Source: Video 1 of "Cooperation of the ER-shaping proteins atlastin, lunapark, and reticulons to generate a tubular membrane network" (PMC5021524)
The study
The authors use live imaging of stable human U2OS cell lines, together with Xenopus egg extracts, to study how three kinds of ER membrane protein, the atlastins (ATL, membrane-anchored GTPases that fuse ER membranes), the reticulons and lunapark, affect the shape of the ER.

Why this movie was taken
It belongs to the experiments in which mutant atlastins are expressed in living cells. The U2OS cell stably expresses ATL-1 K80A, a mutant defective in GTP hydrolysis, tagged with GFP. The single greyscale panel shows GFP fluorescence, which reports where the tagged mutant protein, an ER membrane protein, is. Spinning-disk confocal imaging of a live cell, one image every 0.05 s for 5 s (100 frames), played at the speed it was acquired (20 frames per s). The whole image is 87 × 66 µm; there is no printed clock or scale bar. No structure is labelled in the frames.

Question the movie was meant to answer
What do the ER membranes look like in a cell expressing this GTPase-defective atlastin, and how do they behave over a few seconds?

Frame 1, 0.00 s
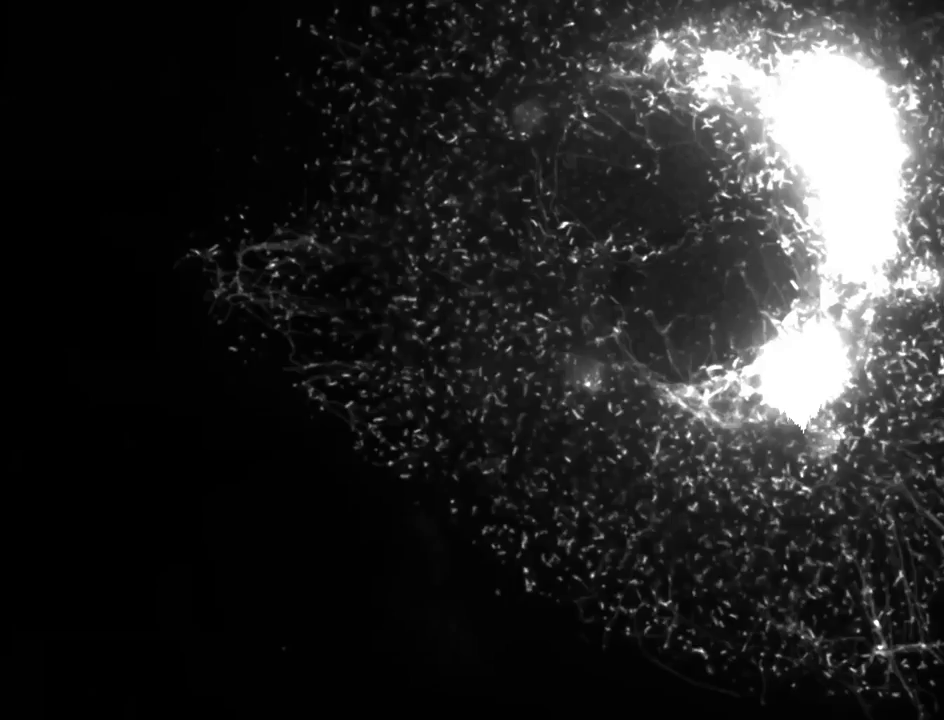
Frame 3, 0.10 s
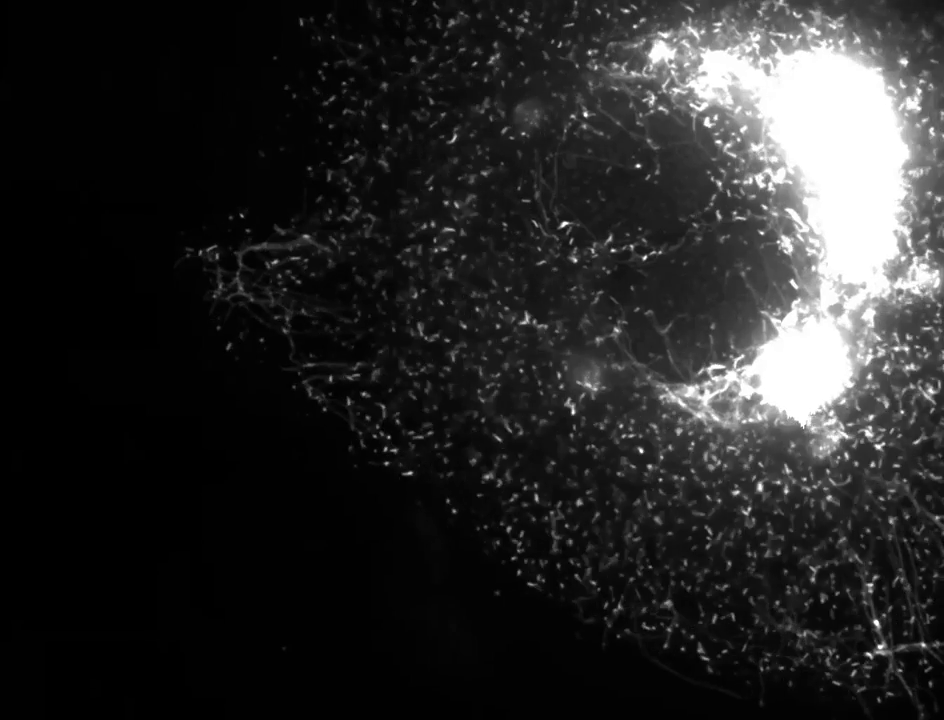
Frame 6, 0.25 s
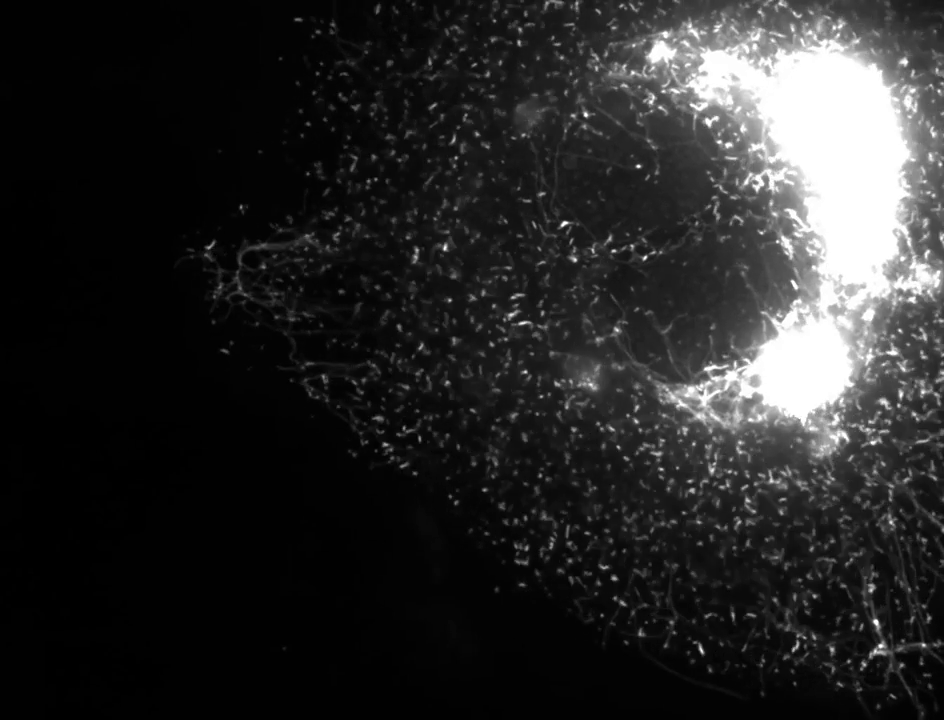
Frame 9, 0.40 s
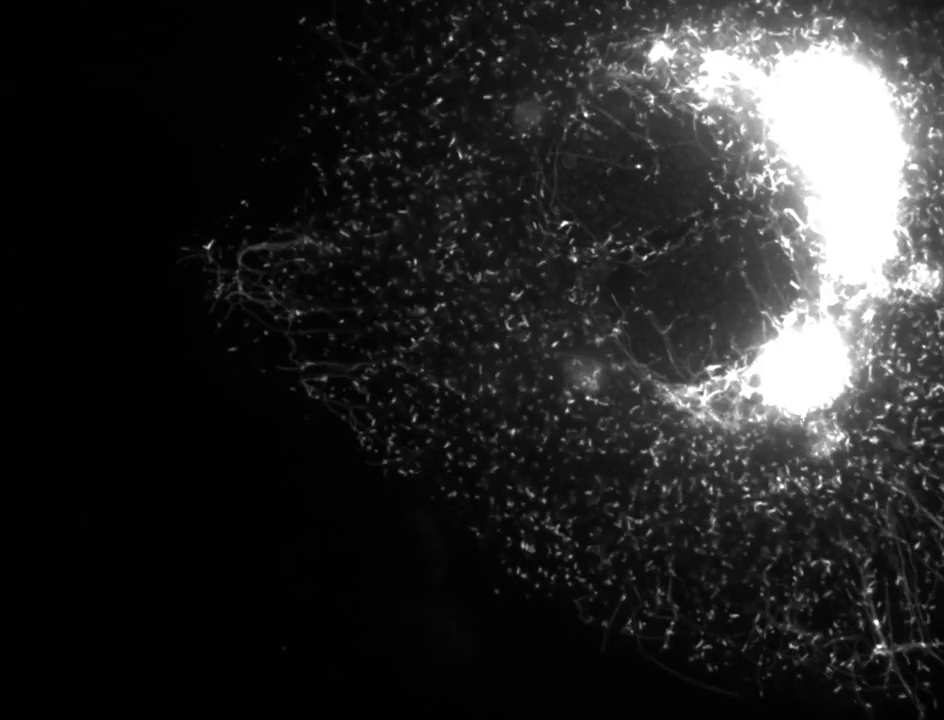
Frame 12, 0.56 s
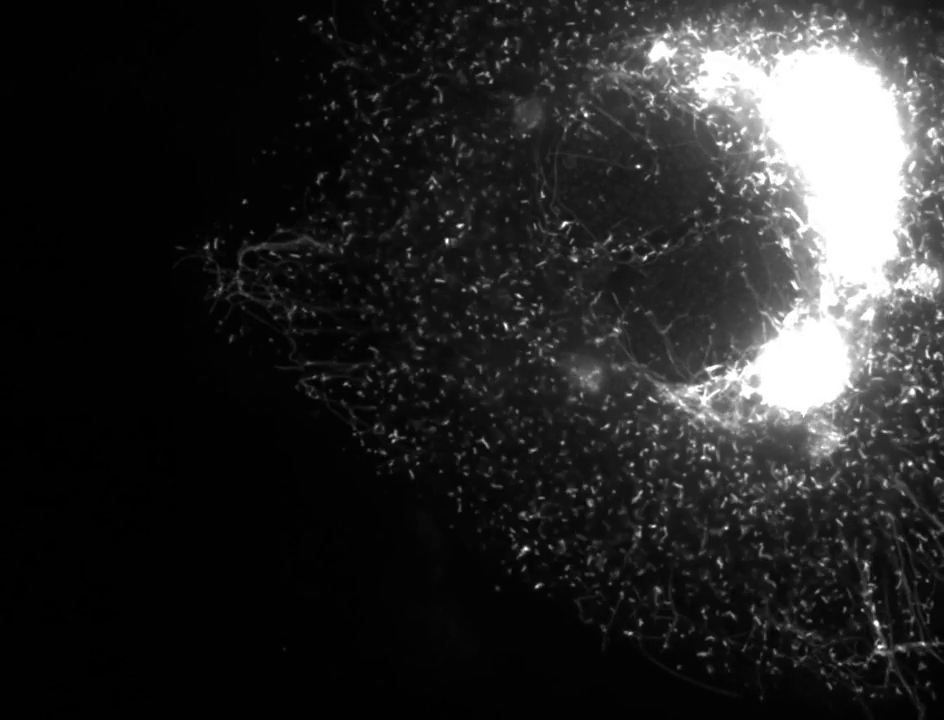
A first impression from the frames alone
Micrometre-scale ER fragments move as if the cytoplasm hardly cages them. Rods about 0.5-1 µm long mostly lose position and angle within 0.05 s, and those still matchable had shifted about 0.25 µm. If that step is simple two-dimensional diffusion, it implies a coefficient of roughly 0.3 µm²/s, within about tenfold of a similar rod in a water-like fluid. Objects this large are commonly expected to be hindered by cytoskeleton and by the ER itself. Losing the connected ER mesh may open the cytoplasm to large objects, so fragmentation could change cytoplasmic mechanics as well as ER shape. Matched rods are few and biased toward slow ones, and active stirring could add to the motion.

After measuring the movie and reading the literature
ER fragments diffuse fast, unevenly, cause untested
In two cells with broken-up ER, the loose pieces jiggle quickly in many places but slowly in others, and nothing in these movies tests whether losing the ER mesh loosened the cytoplasm.

The causal idea, that losing the ER mesh opens the cytoplasm, cannot be tested here: no inert probe, no ER-intact cell at this frame rate, no ATP-depleted movie. What can be tested is the motion.

The motion is real. Over 0.05 s, band-passed correlation in fragment-rich cytoplasm drops to 0.23, while tubule-rich and nuclear areas of the same frames keep 0.83-0.85. Pieces jump beside tubules that stay put. A second K80A cell shows it (2 of 2 cells).

The quoted 0.3 um2/s rests on matching neighbours in a dense field, which favours slow or wrong partners. Image-correlation broadening, blur-independent between lags, gives 1.1 (0.7-1.7) and 1.5 (1.1-2.1) um2/s in two chosen areas; simulations show that it separates 0.3 from 1 and 2. Those areas are not the whole cell. In non-overlapping windows, 8 of 22 reach 0.7, 9 lie between 0.3 and 0.7, and 5 fall below 0.3. Where little static membrane is present, all 11 exceed 0.3 and 7 reach 0.7. In Video 2, 9 of 21 reach 0.7 but 10 are below 0.3, unexplained by static membrane. Relaxation is close to simple diffusion in one area, less so in two.

Rod size is not established. Lengths (0.55-0.64 um) are below simulated 0.7 um rods in 7 of 7 areas. Smeared points explain the aspect ratio in only 1 of 7; six are more elongated, so real short pieces exist. Exposure is unpublished. Size decides the physics: D=1.5 means near-water for a long rod, but about four times water for a 100 nm sphere (calculation).

The paper already says that K80A makes 'small vesicles, which rapidly moved around the cell' and shows it in overlays of Figs 1, 7 and supplements. There, fragments also move among stationary, though unbranched, tubules, so clearing all tubular ER is not needed for motion at 1 s spacing.

Nearest measured case: HeLa nanovesicles diffusing passively at 0.1-0.3 um2/s, with the same tracking bias demonstrated. GEMs are mobile in cells that have an ER. The apparent several-fold excess here is intriguing, but the time base, stirring and cross-lab comparison may account for it.

Conclusion: fast, uneven, diffusion-like motion confirmed in two cells; rods doubtful as sized; opened cytoplasm untested, about 7%. Decisive test: inert probes in K80A, K80A R217Q and untransfected cells, strobed exposure.

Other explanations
(1) Cytoplasm opened by loss of the ER mesh. Tests needed: inert probes in ER-intact and fragmented cells; none can be run here. For: high D; real elongation in 6 of 7 areas. Against: slow windows inside the same fragmented cells (5 of 22, 10 of 21); paper figures show K80A fragments relocating within 1 s among stationary tubules (Fig 7E, Fig 10-supp 1A), although those tubules are unbranched; 40 nm GEMs are freely mobile, near prediction, in hyperosmotic cells that have an ER. About 0.07.
(2) Active random stirring. For: patchy mobility. Against: no consistent directed shift; HeLa vesicles unaffected by nocodazole or ATP depletion. Needs ATP depletion; nocodazole K80A cell is a still only. About 0.2, may coexist.
(3) Time base wrong. Methods name one ORCA AG CCD; from memory, unverified (search 32 found nothing), it may not read this field at 20 frames/s without heavy binning. 0.06-0.1 s would divide D by 1.2-2. About 0.25 as part contributor.
(4) Rods purely motion-smeared points: fits 1 of 7 areas; about 0.1 as the whole account.
(5) Axial loss, compression or noise alone: peak broadening survives axial loss in simulation, tubules in the same frames are stable; about 0.03.

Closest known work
Nearest measured: PMC10587482 (opened): nanovesicles (about 30 nm) in HeLa diffuse passively at 0.1-0.3 um2/s, independent of microtubules and ATP; it also simulates that tracking dense fast vesicles underestimates D. Same motion type and bias; differs in vesicle, cell line, intact ER and speed.
Nearest same system: PMC5021524 (source, opened in passages and Methods): motion stated and shown at 1 s spacing, not measured.
PMC11455953 (opened, passages): REEP1 vesicles of about 30 nm in U2OS move rapidly and take in ATL1 K80A; bulk ER intact there.
PMC12262303 (opened, passages): ER-tethered condensates slow, GEMs mobile.
PMC6876568, PMC11938384: search openings only; ER fragmentation.
Left as new: a tracking-free D, its within-cell spread, and the finding that nearest-neighbour steps understate it in open areas, from two cells.

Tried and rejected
Nearest-neighbour steps as a measure of D: rejected (dense field). My own first reading that most rods are smeared points: narrowed, since it fits 1 of 7 areas. My own first statement that D is 0.7-2.1 in most open cytoplasm: narrowed after non-overlapping counts (7 of 11 tubule-poor windows, 8 of 22 overall). Orientation versus step direction: weak, simulated rods and smeared points both align slightly. Static-tubule width as resolution standard: no profiles passed, so the simulated blur width is assumed. Power spectrum for native pixel size: inconclusive; 4-pixel periodicity probably compression. Video 5 as viscosity standard: drift, time step uncertain. Literature on ER loss altering mobility: none found in limited searches.

